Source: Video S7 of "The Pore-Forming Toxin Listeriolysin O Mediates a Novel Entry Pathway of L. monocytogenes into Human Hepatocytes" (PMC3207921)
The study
The authors work with Listeria monocytogenes and its secreted pore-forming toxin listeriolysin O (LLO), which binds cholesterol in host membranes. They test what LLO does to cultured human cells, and whether it plays a part in bacterial entry, using bacteria, toxin-coated beads and purified toxin.

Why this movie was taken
It belongs to a set in which purified toxin, without bacteria or beads, is added to live HepG2 cells (human hepatocyte line); other movies in the set use a different dose, inhibitors or a toxin variant. Here the dose is 1.2 nM LLO with no inhibitor named. Single phase-contrast panel, no fluorescent marker, 100X objective, 37°C. The label "+ LLO" is absent in the first frame and present in the last. The methods give one image every 10 s for 40 min, with LLO added 10 min after recording starts; this file has only 100 frames, so it may be an excerpt and its exact timing is unsure. No clock or scale bar is visible in the frames shown.

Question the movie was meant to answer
Does the appearance of HepG2 cells change after LLO is added and, if so, how, when and where?

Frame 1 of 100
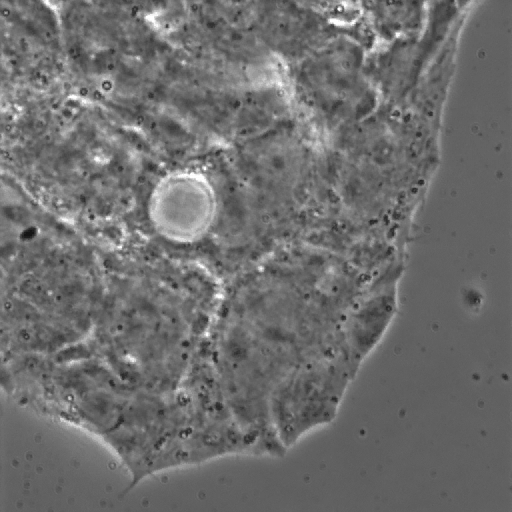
These HepG2 hepatocyte-line cells form a cohesive epithelial island, and before any toxin is marked as added they look intact and well spread. Phase contrast comes from differences in thickness and refractive index, so the bright, irregular seams are probably cell-cell borders, and the small dark or ringed granules in the cytoplasm are probably lipid droplets and other vesicles. The island's free margin is smooth and bows inward between anchored points, one drawn into a thin spike. That shape suggests contractile cortical actin pulling between adhesions, with no broad ruffles or blebs visible. The large round, bright-rimmed body amid the cells may be a bile canaliculus-like lumen, which HepG2 cells are known to form between neighbours, but a big vacuole or a rounded cell lying on top is also possible.

The plasma membrane normally keeps calcium and sodium out and potassium in, while cortical actin supports it. LLO binds membrane cholesterol, oligomerises and perforates the bilayer; in other work, this lets calcium enter and triggers membrane repair and cytoskeletal remodelling. The experiment asks whether 1.2 nM toxin alone visibly changes these cells. Useful places to watch are the free edge, the borders, the dorsal surface and the round body. This single frame gives the baseline shape, but no information on motion.

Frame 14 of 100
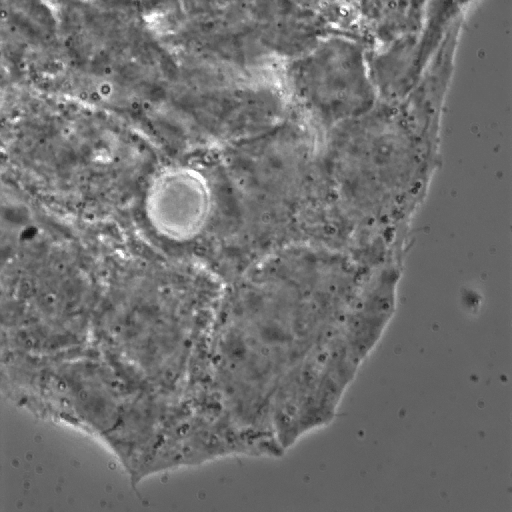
Still without the "+ LLO" label, the cells keep their island intact while rearranging their interiors, so this is probably the resting activity against which any toxin effect must be judged. Dark granules change position within the cytoplasm, especially near the free margin and along borders. This fits vesicle and droplet transport on microtubules, with some jostling by the actin network, though phase contrast cannot separate the two.

The cells also adjust their contacts: the border leading to the round body becomes a more continuous line by mid-interval, and the arc below that body sharpens. Junctional tension or small changes in cell height could do this, although a slight focus change could also contribute.

At the free edge, the spike at the lower tip swings round and fine, hair-like processes, probably filopodia or retraction fibres, become visible, but the concave outline holds. No blebbing, swelling or broad ruffling appears. The round body persists with little change, which doesn't settle its identity.

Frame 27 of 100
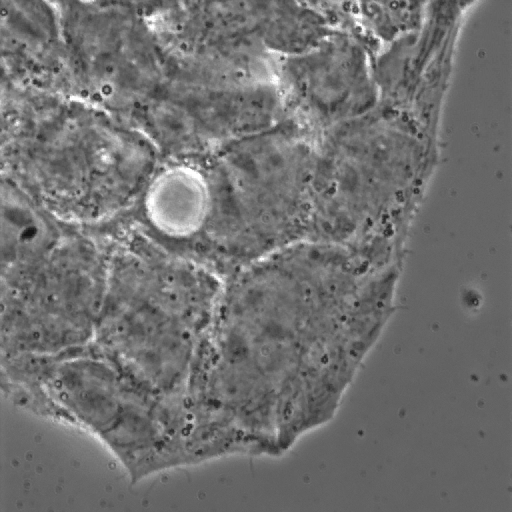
The cells hold their spread shape while their borders become much better defined, still without the "+ LLO" label. Borders that were broken, granular seams sharpen and join up over the second half of the interval, and the cell beside the round body gains a nearly continuous curved outline. Rising junctional tension or slight rounding could steepen the cell edges in this way. However, seams, granules and the dark fibres near the upper free margin (probably actin bundles) all become crisper across the island, so a focus shift probably explains much of it. This should not be counted as a toxin response.

The free margin barely advances: the spike at the lower tip shortens and fine processes shift along the edge, as expected of filopodia or retraction fibres. The lower corner, where the large marginal cell meets the concave margin, is the exception: from about frame 20 it thickens into a small dark fold, so some local edge activity exists at rest. Granules keep rearranging. With no blebs, swelling or broad ruffles, the cells show no sign of membrane damage. The baseline therefore includes clear changes in border contrast and one restless corner, making border sharpness alone a weak readout for LLO.

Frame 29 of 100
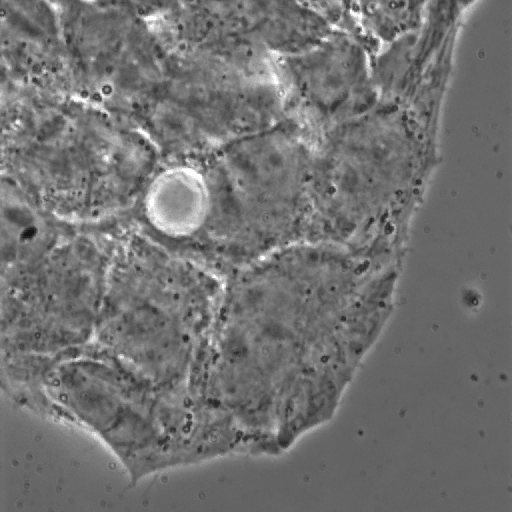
The cells keep the same spread shape and contacts over this very short interval, still without the "+ LLO" label, so what moves is mostly their interior. Granules shift between successive frames in the cell beside the round body and along the free margin, consistent with ongoing vesicle or droplet traffic. Just below that body, a cluster of small bright spots flickers without a net trend. These may be small vesicles or surface folds moving through focus, and nothing marks them as blebs.

The neighbouring cell's curved outline becomes patchier again, while the small cell near the lower margin gains a clearer edge. Such quick, local reversals support the earlier caution about border contrast as a readout. One fine process on the lower margin is no longer visible, having either retracted or left focus, but the margin itself holds, with no swelling or ruffling.

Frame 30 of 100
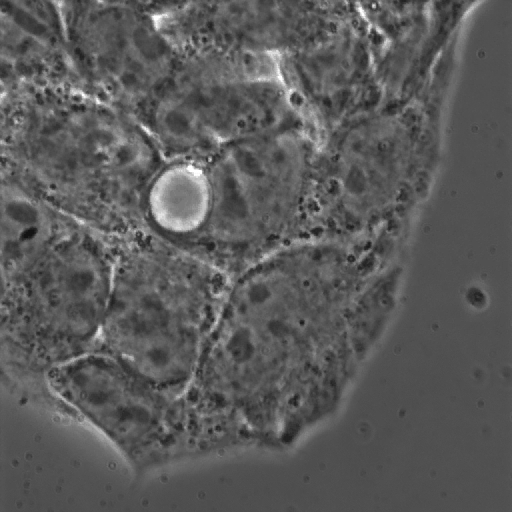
The cells probably did not remodel here. Between two neighbouring frames, the optical section seems to have jumped from near the substrate to higher in the cell bodies. The free margin and its fine processes blur, debris in the medium also changes focus, and the whole island shifts slightly, so this looks like refocusing or handling of the dish, perhaps around toxin addition. The "+ LLO" label is still absent.

The new plane shows more of the cells' anatomy. Dark bodies, probably nucleoli, appear within smoother areas that are likely nuclei, and granules cluster around them and along borders. Several borders become continuous, thin lines where the cells abut. The fibres by the upper margin fade, as expected if they are basal stress fibres.

The round body now has a sharp edge with borders converging on it and cytoplasm curving around it. This modestly favours a fluid-filled lumen or vacuole over a cell on top. No blebs or clear swelling are visible, so this plane needs its own baseline.

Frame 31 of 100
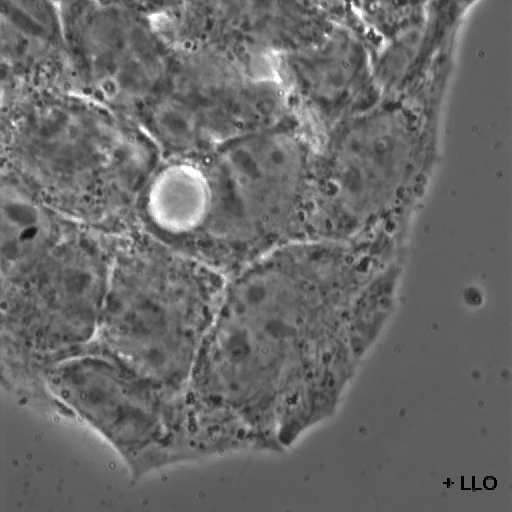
The cells have now reached the marked toxin addition, but they show no clear response yet. They keep their spread shape, joined borders and concave free margin, with no blebs, swelling or ruffles. LLO must still mix through the medium, bind membrane cholesterol and assemble into pores, so an unchanged outline neither shows nor excludes early binding or small leaks.

Nucleoli stay nearly in place, while many granules around them and along borders rearrange more than in most earlier single steps. That could mean an unrecorded pause during addition, a different optical section or faster vesicle movement; one interval cannot tell. Focus has probably shifted again, since fine processes reappear at the lower margin and the small marginal cell's outline breaks up. The round body persists, with modest changes in its rim and adjoining cytoplasm.

The label's arrival supports the idea that the previous jump reflected handling around addition. This frame therefore makes the better post-addition reference.

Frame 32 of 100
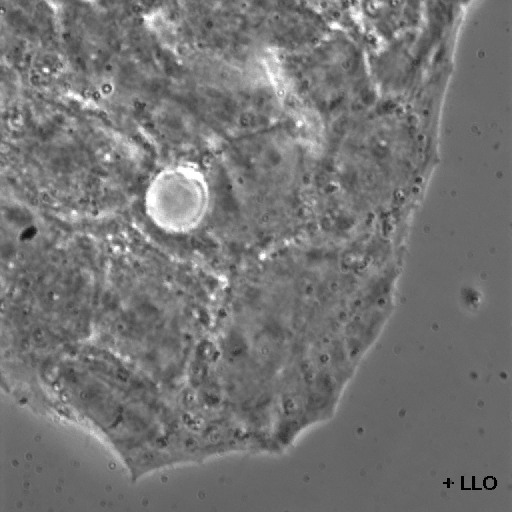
The cells probably have not yet changed shape in response to LLO, because what changes most here is again the level at which they are imaged. Borders that were continuous lines break into granular seams and nucleoli fade, while the thin free margin and its small points sharpen. Focus dropping back toward the substrate explains all of these together. Early loosening of contacts by toxin could also fragment borders, but would not blur nucleoli across the island in one step.

The margin keeps its concave, anchored outline, so cortical tension and adhesion seem to hold, with no clear blebs, swelling or ruffles. Granules differ along borders and near the round body, but traffic and the new plane cannot be separated. That body again shows a second contour inside its rim, as it did in the early baseline, plus bright folds or vesicles on one side, probably a curved wall cut at another height. Neither this plane nor the previous one closely matches the pre-toxin interior, so the outline of the free margin is the safer place to look for a response.

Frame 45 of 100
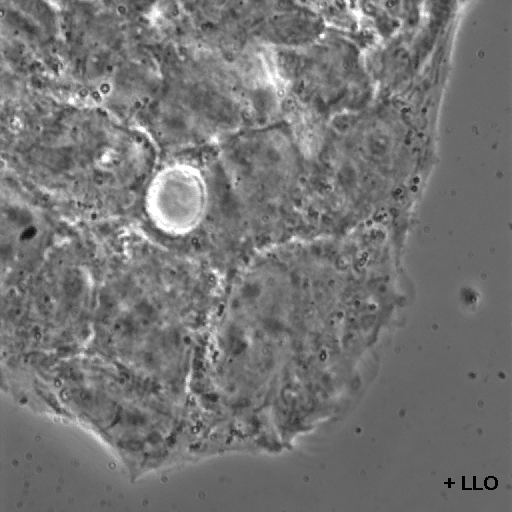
The cells now show their first clear shape change after LLO: the free margin starts to ruffle. Only two frames after the label appears (frame 33), the large marginal cell bulges a tiny, dark-rimmed lobe from its lower corner, beside a small fold already present before addition. From frame 36 it pushes broad, thin, flat lobes past its formerly smooth edge. They widen into a scalloped sheet, then fold into dark ridges, and by the end leave an irregular thin skirt with fine radial fibres. Such thin, folding sheets suggest lamellipodia and ruffles driven by branched actin more than round, pressure-driven blebs, though the first lobe could be bleb-like.

A second, smaller lobe forms where this cell meets its upper neighbour, curls into a dark ring and shrinks to a nub. The concave lower margin and the upper edge beyond that point largely hold, so the response is local. Calcium entry through LLO pores could activate Rac and actin assembly, but the movie shows neither pores nor calcium. No protrusion of this extent occurred before addition, which favours toxin, although handling or spontaneous ruffling remains possible.

Inside the island, borders become more continuous and the round body slightly more oval. Nucleoli also reappear, so focus may contribute. The cells remain attached and joined, without obvious lysis.

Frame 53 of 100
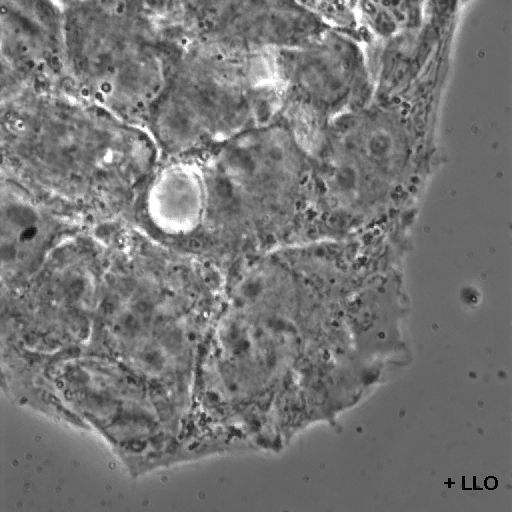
The large marginal cell keeps ruffling, so the response to LLO looks like sustained edge remodelling rather than one brief burst. Its thin skirt advances into a lobed, granule-poor sheet, then repeatedly folds into dark ridges and re-extends. By the end, a thick fold sits at the most protruding corner, and the lower part of this active edge has drawn into scallops with short points where radial fibres had been. This cycling fits actin-driven lamellipodia that lift and fold back where adhesion is weak. Calcium entry through pores could drive it, but that remains a guess.

Activity is spreading to other cells: from about frame 49 a faint veil runs along the far part of the concave lower margin, curls into a small fold two frames later and withdraws by the end, leaving the arc smooth again. The edge where the upper neighbour meets the ruffling cell becomes uneven once more and gains a small projection. Quiet margins can therefore respond briefly, though tension or adhesion soon restores them.

Inside, borders, nucleoli and granules sharpen together in one step midway, pointing mainly to focus; the round body's altered rim is therefore weak evidence. No obvious swelling or lysis appears.

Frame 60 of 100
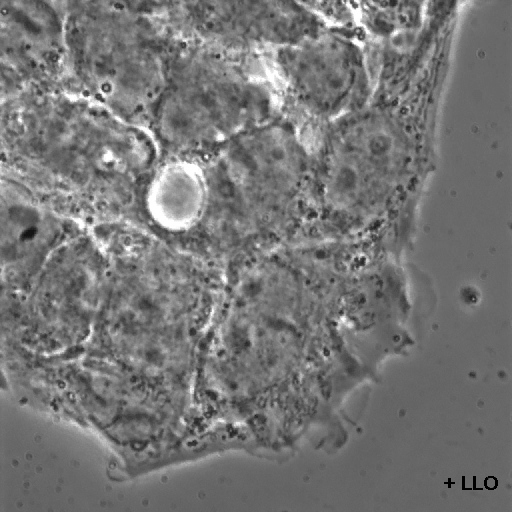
The response to LLO is widening along the free edge, as the cells extend new thin sheets on both sides of the protruding corner. Over the second half of the interval, the large marginal cell pushes a pale, smooth lobe past a dark fold on the outer side of that corner, then fans out another membrane veil lower down, where there had been scallops and points. A straight rib crosses the corner sheet and then fades, perhaps a passing fold or actin bundle. The neighbour toward the upper margin extends a thin lobe early on and mostly takes it back by the end.

At the lower tip, a previously quiet anchor point, a flat veil starts to spread along the concave side at about frame 56, is widest two frames later and is already curling into a small dark-rimmed fold by the end. That rise and collapse, within about four frames, favours a ruffle, although a short-lived bleb is possible. Several separate sites fit a toxin bathing the whole island, with local adhesion or cortical tension perhaps setting where edges give way.

Short threads, possibly mitochondria, become clearer in the marginal cell, though focus may contribute. Nucleoli and borders persist, without obvious lysis.

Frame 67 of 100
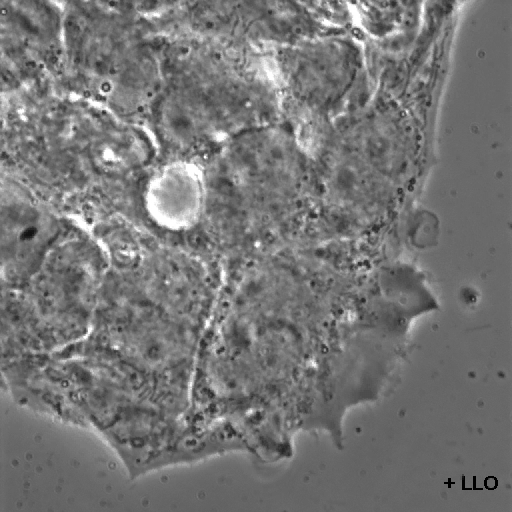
The large marginal cell turns its separate veils into one broad lamella, so the response to LLO now includes net spreading as well as ruffling. Early in the interval, thin membrane fills the notch between the corner and the lower folds. The pale lobe at the corner thickens and darkens in place and becomes part of the sheet. The lamella then widens, stays nearly free of granules and darkens in patches, probably where it thickens or folds. This suggests branched actin pushing the membrane out while excluding organelles.

Tension also seems to return at the edge: the corner draws into a sharp dark point, and smooth concave arcs form between it and lower spikes, as if new adhesions were resisting contraction.

Separately, the edge of the upper neighbour puts out a new pale lobe at about frame 64, and within two frames this becomes a compact, dark-rimmed ring, either a curled ruffle or a bleb. The lobe at the lower tip withdraws within a few frames, leaving a sharp point, so that site was only briefly active. Another fold and pale lobe arise farther along the lower margin. Borders and nucleoli persist, without obvious lysis.

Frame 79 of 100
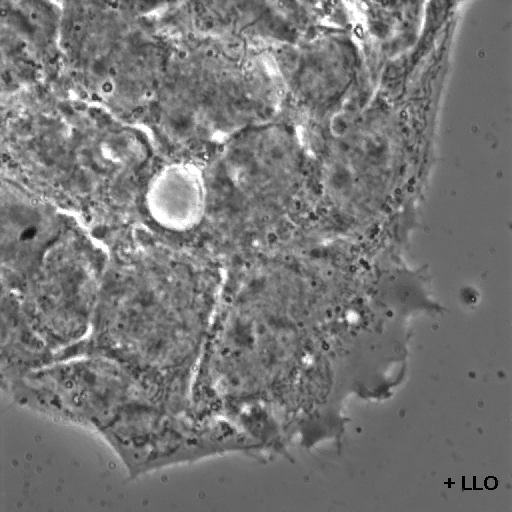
The large marginal cell keeps its new lamella but rebuilds its edge in turns, so the response to LLO still looks like active remodelling. Early on, the sheet darkens and its margin draws into smooth arcs between spikes, suggesting contraction between adhesions. Later it pushes out a rounded veil that curls into a dark ridge. Lower down, fine radial fibres appear first, then a thin veil fills the gap between them and folds, as if branched actin advanced between existing anchors.

The neighbour's dark-rimmed ring darkens, then shrinks within a few frames to a ragged edge, and the lobe on the lower margin withdraws to fine fibres; either a ruffle or a bleb could do this.

Granular, thread-like cytoplasm moves into the lamella's base, so organelles begin to follow the spreading. There, a diffuse bright patch condenses by about frame 72 into a compact round body that persists, and a second, smaller one does the same nearer the lower corner. They could be fluid-filled macropinosomes closed from ruffles, although no uptake is seen. Borders and nucleoli persist, without obvious lysis.

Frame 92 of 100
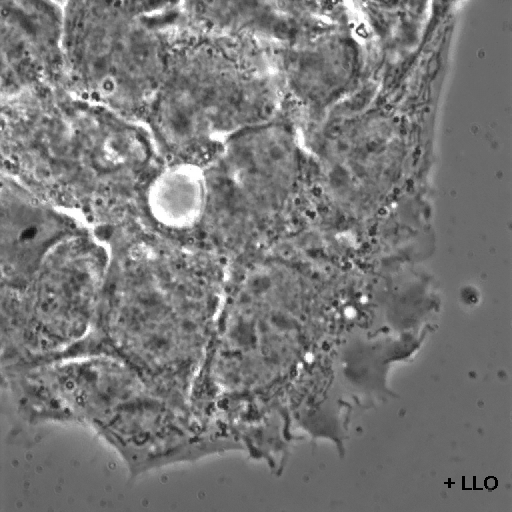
The cells spread their response to LLO to stretches of margin that had been quieter, while the large marginal cell keeps remodelling its lamella. The neighbour's edge, above the active corner, grows a lobed veil. At the far end of the concave lower margin, a broad veil pushes out from frame 81, folds into ribs and a short spike within about five frames, then spreads again, though the arc beside it stays smooth. The corner spike broadens into a scalloped sheet, and a small pale lobe fills the gap below it and curls into a dark ridge that joins the corner to the lamella. The lamella itself darkens before starting to thin, and dark ridges form near the lower corner late on. Such asynchronous cycles fit branched actin pushing and folding at separate sites, under toxin reaching the whole margin.

Behind the ruffles, the marginal cell gathers more bright round bodies: the largest persists, another forms beside it, and the smaller body nearer the lower corner gains a close partner, making a pair. Their number and position strengthen the guess of macropinosomes, but closure is not seen and focus could sharpen existing vesicles. Whether they carry damaged membrane is doubtful: another study found that LLO pores are not cleared by endocytosis (PMC6215411). Nucleoli and most borders persist, without obvious lysis.

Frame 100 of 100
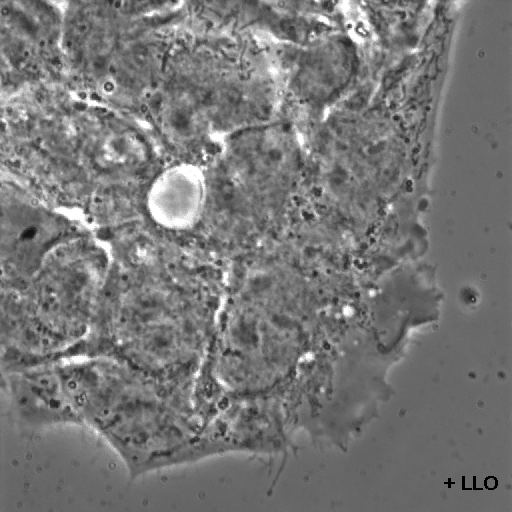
The large marginal cell ends the movie by spreading its lamella flat, with no return to its smooth pre-toxin edge. The dark, thickened patch thins early on, and membrane fills the space between the corner sheet and the lower spikes, leaving one broad, finely serrated sheet. Meanwhile, the dark ridge at the corner bends inward along the sheet, as a ruffle folding back would. The neighbour's veil curls into dark-rimmed lobes.

At the lower corner, the cell withdraws its ridges and leaves fine fibres, one long and probably a retraction fibre, beside a smooth pale lobe that could be a bleb or a vacuole. The earlier bright pair draws together into one elongated body, perhaps fusing macropinosomes, though contact alone would look similar.

The middle of the concave arc is smooth and borders and nucleoli persist, so 1.2 nM LLO is followed by sustained, local, probably actin-driven edge remodelling without visible lysis; the island covers about 5% more of the view than before addition. In companion movies, cells given the same dose with genistein, a lower dose with cytochalasin D, or the LLOpL variant form no comparable sheets, which makes handling an unlikely cause. Pore formation, calcium entry and membrane repair remain inferred.

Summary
HepG2 plasma membrane separates ions while cortical actin and adhesions hold the island's edge. LLO is known to bind cholesterol and form pores; calcium entry could then activate actin assembly, though neither is visible here, and with the related toxin pneumolysin, astrocytes changed shape without needing calcium influx (PMC3210454). Before the label (frames 1–30), the cells keep smooth, anchored margins while granules move, apart from a small fold at the lower corner. Refocusing around addition (frames 30–32) alters interior contrast without clear remodelling. The label appears at frame 31. A tiny lobe forms at the lower corner by frame 33 and broad veils by frame 36. Frames are probably about 20 s apart, because 30 frames precede an addition set at 10 min; onset is then roughly 40–100 s. Thin sheets extend and fold through frames 45–60, then merge by frame 67 into a broad, granule-poor lamella. Its edge alternates between protrusion and tension-like arcs between spikes. Neighbouring margins and the ends of the concave arc join in briefly (frames 49–58, 81–92), and bright round bodies gather behind the lamella. At frame 100 it remains spread and serrated, with the island covering about 5% more of the view. Nucleoli and most contacts persist, without obvious lysis.

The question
Yes: the cells' appearance changes after LLO, mainly at the free edge. Frames 1 and 29 show the smooth baseline; frames 31–32 show no clear response. Frame 45 shows ruffling, frame 67 net lamella growth, and frame 100 sustained spreading. Margin turnover nearly triples (frames 37–60 against 5–28). The large marginal cell responds most, its neighbour, the lower tip and the far concave margin less and intermittently, and the middle of the concave arc least. Companion movies make toxin the likely cause: at 0.5 nM LLO, cells ruffle later (not yet clear at frame 42, clear by 50), whereas cells with 1.2 nM LLO plus genistein, 0.5 nM LLO plus cytochalasin D, or 10 nM of the LLOpL variant form no comparable sheets, despite similar handling. This points to tyrosine kinases and actin; other work reports rapid Src activation by LLO (PMC12959841). One island per condition is a small sample. Interior changes are confounded by focus, and no pores, calcium or actin are labelled.

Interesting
The marginal cells respond unevenly: the convex edge spreads and stays spread, while the concave arc puts out only passing veils near its ends (frames 49–60, 81–92). Strong adhesion and tension may restrain protrusion there, although cell-to-cell differences could also explain it. The pattern is clear, its cause uncertain. Patterned islands, traction measurements and live actin and LLO labels would test this.

The large marginal cell gathers bright round bodies behind its lamella (two compact by frame 72; more at 92 and 100). They could be macropinosomes taking up fluid. A role in removing damaged membrane is less likely, since LLO pores were reported not to be cleared by endocytosis (PMC6215411). I am moderately confident of the accumulation, less of its identity. Fluorescent dextran, labelled LLO and macropinocytosis inhibitors would help.

The large round body slowly shrinks: its footprint falls by about 7% before the label and about 23% by the end, while it becomes slightly more oval (frames 1, 29 and 100). Because shrinkage starts before toxin, LLO cannot be its only cause; if the body is a bile canaliculus-like lumen, it may be losing fluid or being squeezed. Confidence is moderate for the shrinkage and low for any toxin effect, as focus changes around addition. Canalicular markers with confocal stacks and mock addition could test this.

